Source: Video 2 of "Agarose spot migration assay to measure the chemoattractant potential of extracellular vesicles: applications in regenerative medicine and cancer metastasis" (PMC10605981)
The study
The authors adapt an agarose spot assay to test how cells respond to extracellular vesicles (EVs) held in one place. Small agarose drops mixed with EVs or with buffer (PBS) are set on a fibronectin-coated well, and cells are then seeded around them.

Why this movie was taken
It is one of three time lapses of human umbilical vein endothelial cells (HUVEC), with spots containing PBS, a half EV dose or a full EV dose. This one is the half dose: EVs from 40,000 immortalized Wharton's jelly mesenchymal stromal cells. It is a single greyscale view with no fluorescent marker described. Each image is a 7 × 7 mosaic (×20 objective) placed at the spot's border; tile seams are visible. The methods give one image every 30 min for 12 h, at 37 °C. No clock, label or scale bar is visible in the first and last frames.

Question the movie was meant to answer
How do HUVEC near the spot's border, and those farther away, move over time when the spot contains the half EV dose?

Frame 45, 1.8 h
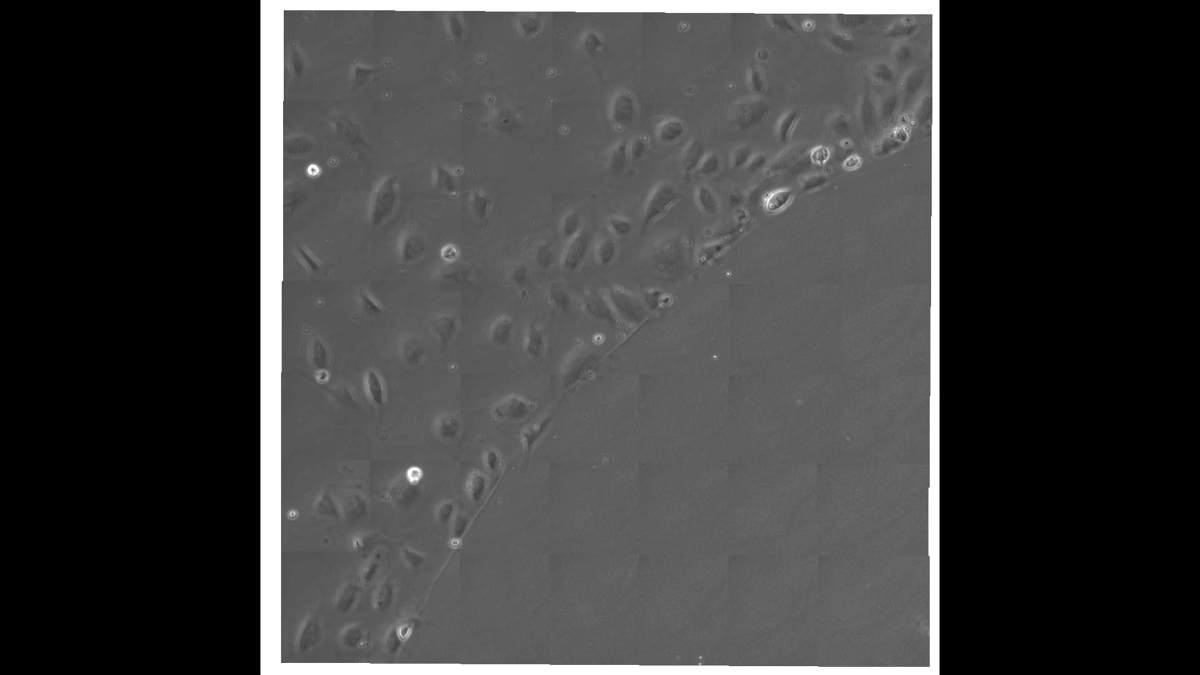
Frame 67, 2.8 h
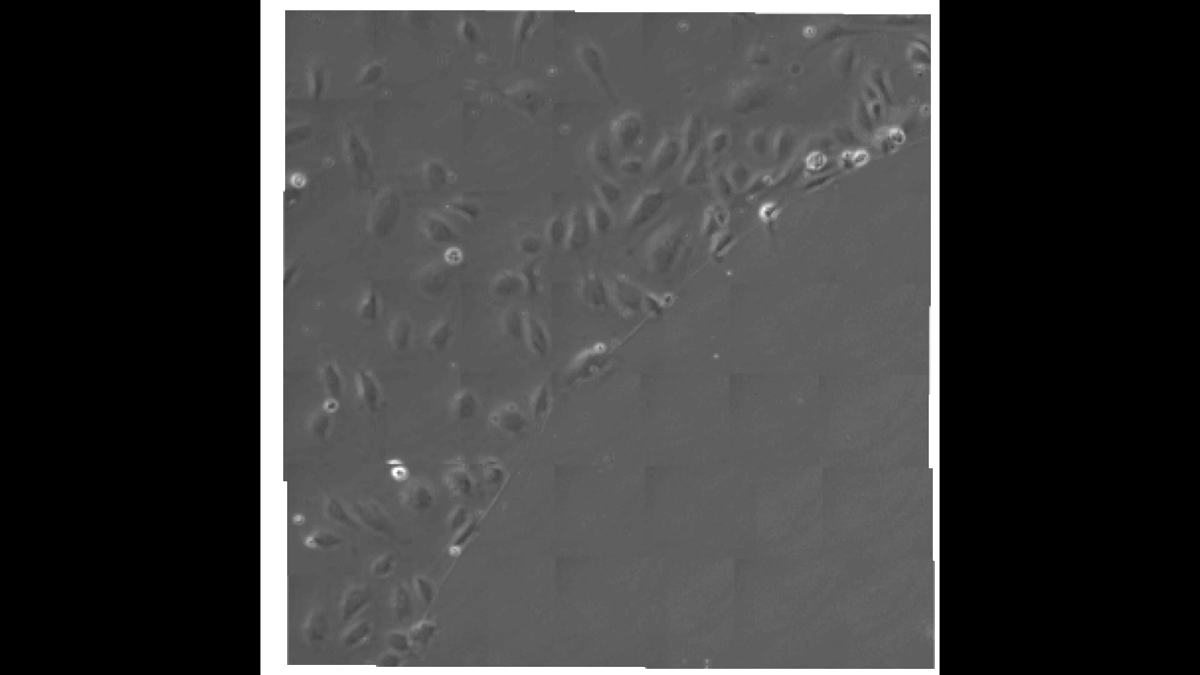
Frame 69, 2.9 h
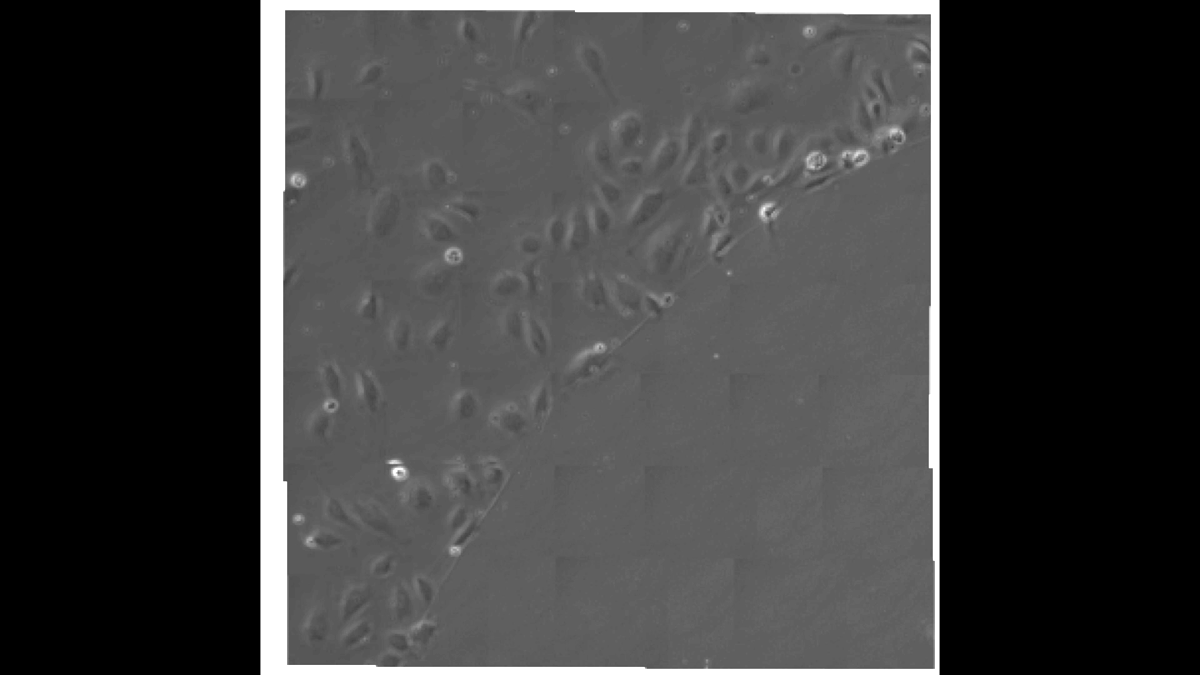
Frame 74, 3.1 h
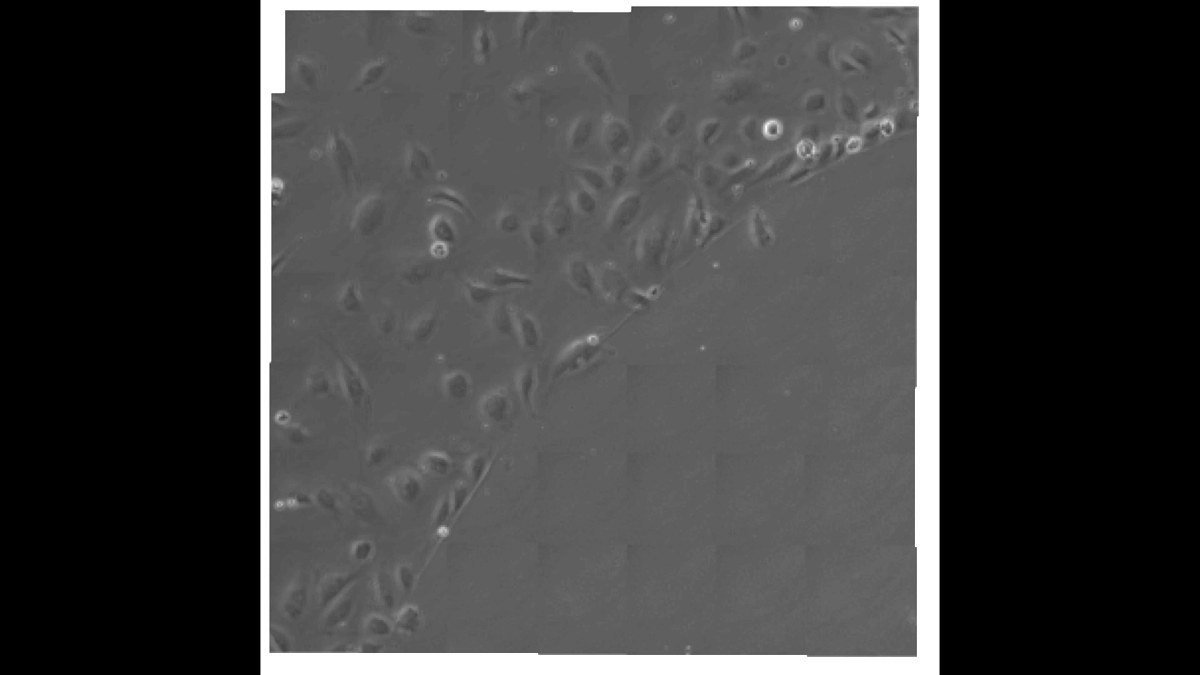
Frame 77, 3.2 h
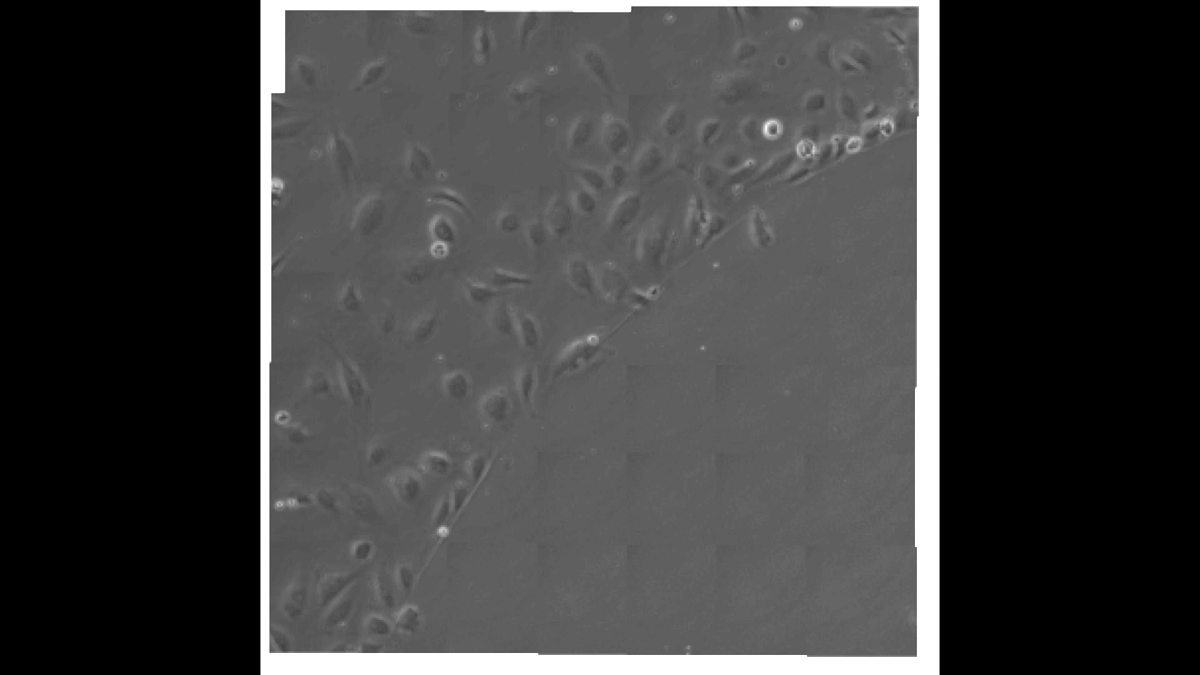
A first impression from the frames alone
Mitotic figures cluster in the first half, nearly vanish while entry spreads, then reappear at the end. Seen: newly bright round cells or doublets that are soon replaced by flat cells, or look like divisions, recur in panels from 0.7 to 6.2 h (for example 0.7, 1.0, 1.7, 1.8, 3.1, 3.4, 3.7, 4.4, 5.5 and 6.1 h). From 6.5 to 10.6 h I find almost none beyond long-lived bright bodies and one seam-cut cell at 8.9 h, although more cells are present. New rounded figures return at 11.0 and 11.9 h. Inference: the population may be partly synchronised by plating, or may pass through a division-poor, migration-rich phase. Entry spreads to several sites from about 7.6 to 8.9 h, inside this lull, so delayed entry could partly follow cell-cycle state or medium conditions and not only EV release. The notes record single divisions but not this timing.

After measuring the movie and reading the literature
Cell divisions pause in one movie, not its controls
In the half-dose movie of blood-vessel cells beside a vesicle-loaded gel, 14 of 16 clear divisions fall in the first half and only one in the next 15 images, but neither companion movie pauses like this, so local chance is the likeliest reason.

First, what is missing: a blinded count and replicate spots could not be run, lineages were not traced, and part of the control comparison moved against my reading when I searched harder.

Cells round up and turn bright when they divide, so divisions can be counted in this unlabelled movie. Its 290 frames hold 40 separate images. I looked for bright cells absent just before and replaced by two flat daughters just after. The first reader saw correctly: 14 of 16 clear divisions (16 of 19 with doubtful ones) lie in images 2-21, one in images 22-36, and one or two in the last four. The 'return' is weak: one clear division inside the spot and one rounded cell in the very last image.

Focus and cell loss do not explain the lull. Sharpness drops at image 10, yet 10 clear divisions follow before the lull, and cell number does not fall. A permissive search recovered both known late divisions and found no further one.

The proposed biology is not supported. The PBS movie has 6-7 divisions in the same window, and the full-dose movie keeps dividing while cells are inside its spot. PBS and half dose share image count, timing and focus steps, and Fig. 4 places the doses in one well. They were probably filmed together, so shared medium or plating synchrony should have paused both. Entry and division are not exclusive: half-dose cells divide at the border (image 21) and inside the spot (image 37).

Chance is my leading account, at about 55%. An equally empty 15-image window arises in 1-4% of random schedules, before allowing for choosing this feature among many, and the longest gap is ordinary. Against this, the half-dose versus PBS contrast is p = 0.048-0.09 depending on which doubtful cells count, so a local or half-dose effect is not excluded. Divisions close in space are weakly close in time (p = 0.078), which kinship could give, as in leukaemia sisters (PMC6303304). I call it 'not real' in the sense that no effect beyond chance is shown; the counts themselves are there.

The paper neither mentions nor plots divisions. Two practical points remain. Cells divide in 2% serum during the assay, whereas an earlier agarose-spot protocol lowered serum to prevent this (PMC5430824). And 40 images at 30 min would be about 19.5 h, not 12 h.

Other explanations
1. Half-dose EV effect or another local influence on this field (about 15%). For: lull in the half dose only; contrast with PBS p about 0.05-0.09. Against: the full dose keeps dividing with cells inside its spot; half-dose cells divide at the border (image 21) and inside the spot (image 37), so entry and division are not exclusive. Median step size rises only from 5.7 to 7.3 px between halves (PBS 6.1 to 6.8; nearest-neighbour estimate), which is mildly in the rival's favour.
2. Plating synchrony or shared medium (about 10%). For: freshly seeded cells; PBS also declines mildly. Against: PBS divides through the lull images. PBS and half dose share image count, transition frames and focus losses at images 2 and 10, and Methods and Fig. 4 place doses in quadrants of one well. That these two movies shared a run is inferred.
3. Detection failure or rounding between images (about 10%). For: nearly all roundings last one image, so some are missed; faint ones exist. Against: the permissive search found none in the lull while recovering both known events and finding one more in PBS; misses should be even over time.
About 10% is left for causes not listed.

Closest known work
PMC5430824 (passages opened), nearest for this assay: agarose spots with serum lowered to 0.1% 'to ensure no cell proliferation during the overnight incubation'. Same: division treated as a concern in this assay. Differs: PC-3 cells and chemokines in the passages read; no division time course.
PMC6303304 (passages opened): sister leukaemia cells have correlated cycle lengths (r = 0.85 vs 0.25 for random pairs). Same principle for kinship clustering; differs in cell type, no migration.
PMC9455930 (keyword search inside the paper, no match): iWJ-MSC-EVs and endothelial migration.
Seen only in search listings, not opened: PMC7922033, PMC6414815, PMC7927118.
Left as new: only an unreplicated timing pattern in one field. I found no paper reporting it.

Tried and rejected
Defocus: rejected, shift is at image 10 and 10 strict events follow it. Cell loss: rejected, counts do not fall. First lower-threshold search missed the events in images 30 and 37, so it was replaced by the permissive search of a check. Cell-count growth as a check on missed divisions: too noisy (no rise across images 13-21, which hold 8 strict divisions). Automated count of cells inside the spot: discarded, mostly tile seams. Image-correlation decay to compare frame intervals: 0.52-0.58 at lag 1 for PBS and half dose, 0.43-0.45 for full dose, confounded by focus, inconclusive. The permissive search was not run on the full-dose movie, whose focus and very large or edge candidates differ, so its count is less comparable.

